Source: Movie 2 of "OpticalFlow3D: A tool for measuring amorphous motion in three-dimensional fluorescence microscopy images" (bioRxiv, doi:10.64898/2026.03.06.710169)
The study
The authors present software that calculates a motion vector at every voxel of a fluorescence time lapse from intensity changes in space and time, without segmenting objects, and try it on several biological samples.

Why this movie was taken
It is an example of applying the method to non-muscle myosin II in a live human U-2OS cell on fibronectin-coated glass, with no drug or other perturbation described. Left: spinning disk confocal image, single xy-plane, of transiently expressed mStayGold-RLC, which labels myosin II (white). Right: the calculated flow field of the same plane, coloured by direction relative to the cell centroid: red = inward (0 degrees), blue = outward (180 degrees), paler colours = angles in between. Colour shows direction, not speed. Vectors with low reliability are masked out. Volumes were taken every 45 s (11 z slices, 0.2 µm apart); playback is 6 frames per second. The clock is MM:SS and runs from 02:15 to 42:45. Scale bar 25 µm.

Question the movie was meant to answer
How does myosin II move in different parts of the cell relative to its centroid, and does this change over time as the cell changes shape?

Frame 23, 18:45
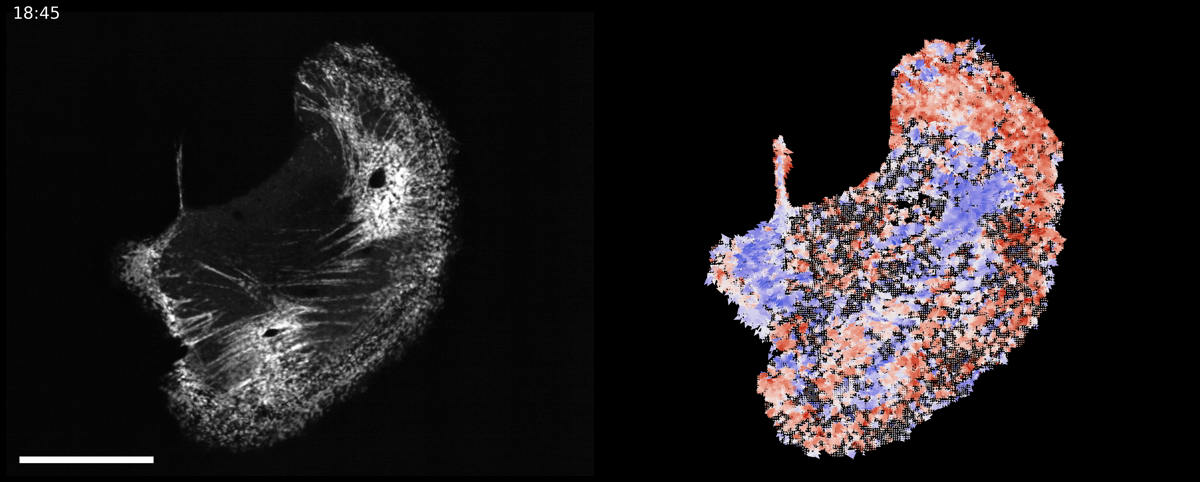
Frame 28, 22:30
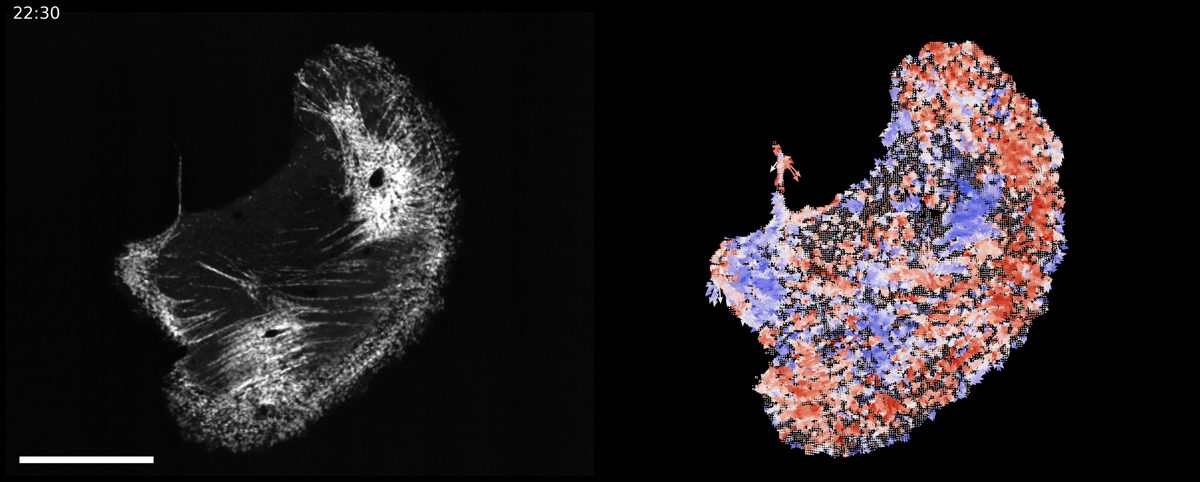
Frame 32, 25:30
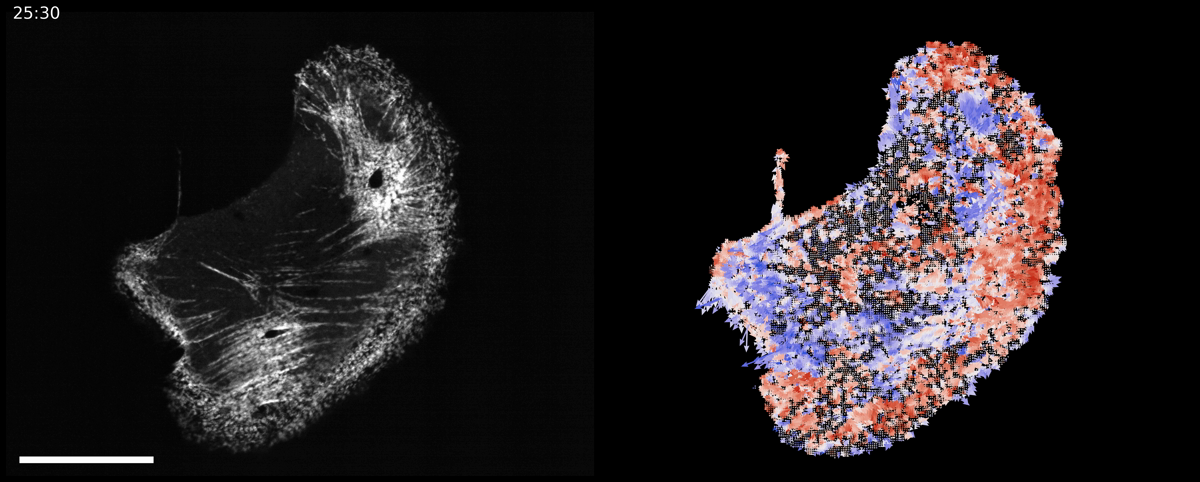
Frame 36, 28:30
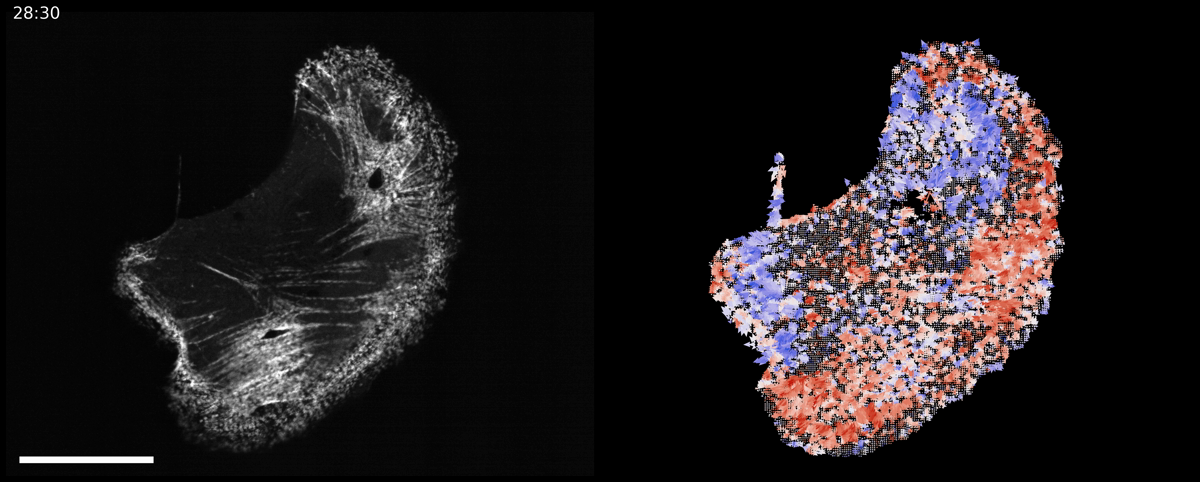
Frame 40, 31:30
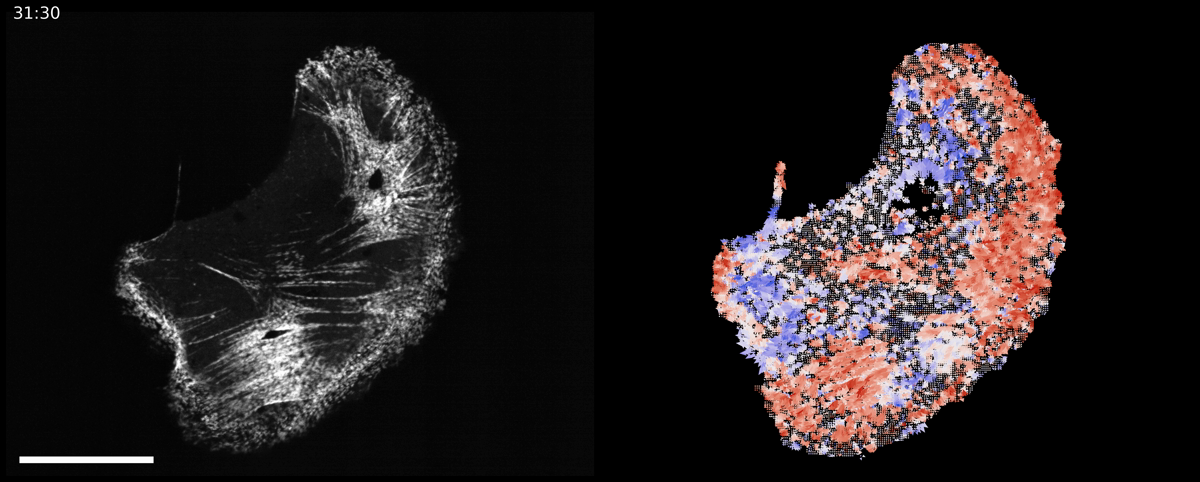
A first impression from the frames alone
Opposed myosin flows in one small protrusion, then a fast reversal of its body without edge movement. Seen: from about 17:15 the protrusion's rim moves inward while its body moves outward, and this persists with interruptions until about 34:30. Between 35:15 and 36:45 nearly the whole body turns inward, holds that direction to about 39:45-41:15, then becomes incoherent. The tip barely moves throughout. Known: retrograde flow explains an inward rim but not a body moving outward for tens of minutes after the tip stalls. Inference: the body was pulled toward the edge by anchored bundles, and a change in clutch engagement or in the balance of tension flipped its direction within one or two frames. Flow direction and edge velocity look uncoupled here.

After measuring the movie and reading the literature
Myosin in a new protrusion converges, then recoils
In the one young protrusion filmed in one human cell, myosin II converged at the tip from both sides, slowed over about ten minutes, and then drifted slowly backward just as the protrusion as a whole stopped growing.

A new protrusion grows from the left side of this U-2OS cell. Filopodia fuse into a small lamella with a concave myosin bundle at its base. The first reader saw rim and body moving in opposite directions, then a fast reversal of the body without edge movement. This is one event in one cell. No actin, adhesion or force signal was recorded, so causes are untested.

The opposed flow is real at the tip and already published. The authors' colours there go from 95% inward at the rim to 18% at 7 µm depth in frames 33-38; my own flow gives 0.046 µm/min inward and 0.161 outward at the same places. Myosin converged at the tip in 6 of 6 windows up to frame 52, and the tip band narrowed from 7.6 to 3.6 µm. The mid section converged weakly and the flank not at all; there the band widened. The paper shows the opposed flow in Fig. 3B and Figs S4-S5 and suggests a compression zone.

The reversal is right in direction but slow and staged. Drift-subtracted outward speed fell from 0.104 µm/min to 0.085, 0.030, 0.019 and zero, then became 0.056 inward in frames 47-52. Of 28 blocks, 24 were inward then. Two strands turn back by 0.5 and 1.1 µm. Intensity and drift do not jump; focus is untested. Most speed was lost before the colours changed, and the colour shows angle regardless of speed. Disagreements remain: block correlation puts the zero crossing several frames earlier, and deep in the tip my flow is near zero where the colours are inward.

The edge was not still. Only the tip stalled. The flank advanced several micrometres until about frame 46, and mean edge speed fell from 0.18 µm/min at frame 45 to about zero at frame 48. Reversal and the end of protrusion coincide. At the tip alone, edge and body do differ: myosin behind it kept moving forward after it stopped.

My reading, at about 55%, is contraction of a young myosin band at the tip, with slow recoil when the protrusion stops growing. On the flank, myosin may simply follow the edge. An adhesion or tension switch remains possible. Movie 1 showed no equivalent (0 of 1 measured). Coalescence of myosin in retrograde flow and arcs from filopodial roots are known, as is stepwise lamella advance. What remains new is the late sequence in this one protrusion: a new case of a known kind.

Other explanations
1. Myosin simply follows the advancing protrusion and stops with it, without two-sided contraction: about 20%. Fits mid and flank, where the edge advances to about frame 46. Does not fit the tip, where the body moved outward after the edge stalled.
2. Clutch or adhesion change, or a shift of tension from anchored bundles (first reader's idea): about 20%. Fits the fairly sharp last crossing; other regions also shift at frames 42-47 (low stress fibres from 0.064-0.085 to about 0 µm/min in x, right lamella from -0.03 to +0.04). Does not explain the ten minutes of slowing beforehand. Untested: no adhesion or force data.
3. Drift, focus or brightness change: about 5%. Drift and brightness are too small or steady and strands visibly turn. Focus is untested.
Display effect, partly true rather than a rival: colouring by angle alone makes a slow passage through zero look like a sudden flip.

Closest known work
Nearest: the source preprint itself (opened). Same protrusion, same opposed flow and compression-zone reading. What is left as new: the staged slowing and slow reversal after 27 min, and its coincidence with the end of edge advance, in one event.
PMC3396643 (opened in passages): NMII filaments form in lamellae, flow retrogradely and coalesce; small arcs form along concave edges from filopodial roots. Same: filopodia, concave arc, coalescence. Differs: REF52 cells after blebbistatin washout, arcs move inward.
PMC2535565 (opened in passages): the lamellum boundary advances during protrusion while myosin spots flow inward. Differs: a boundary moves outward, not the myosin; no reversal in the passages read.
PMC11378911 (opened in passages): Rho, ERM and delayed NM2 activity in protrusion-retraction cycles. Differs: activity and edge motion, not myosin flow direction in the passages read.
PMC12936205 (abstract only): outward microcluster motion with actin waves in lymphocytes; different structure.
Nine searches found no report of this exact sequence; they cover only open papers' titles and abstracts.

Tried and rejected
First edge mask filled the loop beside the retraction fibre (rim area jumps from about 1,300 to 2,800 px), so rim and edge speeds were redone row by row. One script failed on a library argument and was rerun. Bar registration locked wrongly before frame 28 (about 6 px offset); only later frames are used. Strand tracks at y=272 and y=295 jumped and are not cited. The Movie 1 scale bar was not detected; 0.19 µm/px was assumed. The first flow-panel crop missed the tip and was replaced. The explanation 'one contracting band throughout the protrusion' was rejected by the section test: it holds at the tip only.

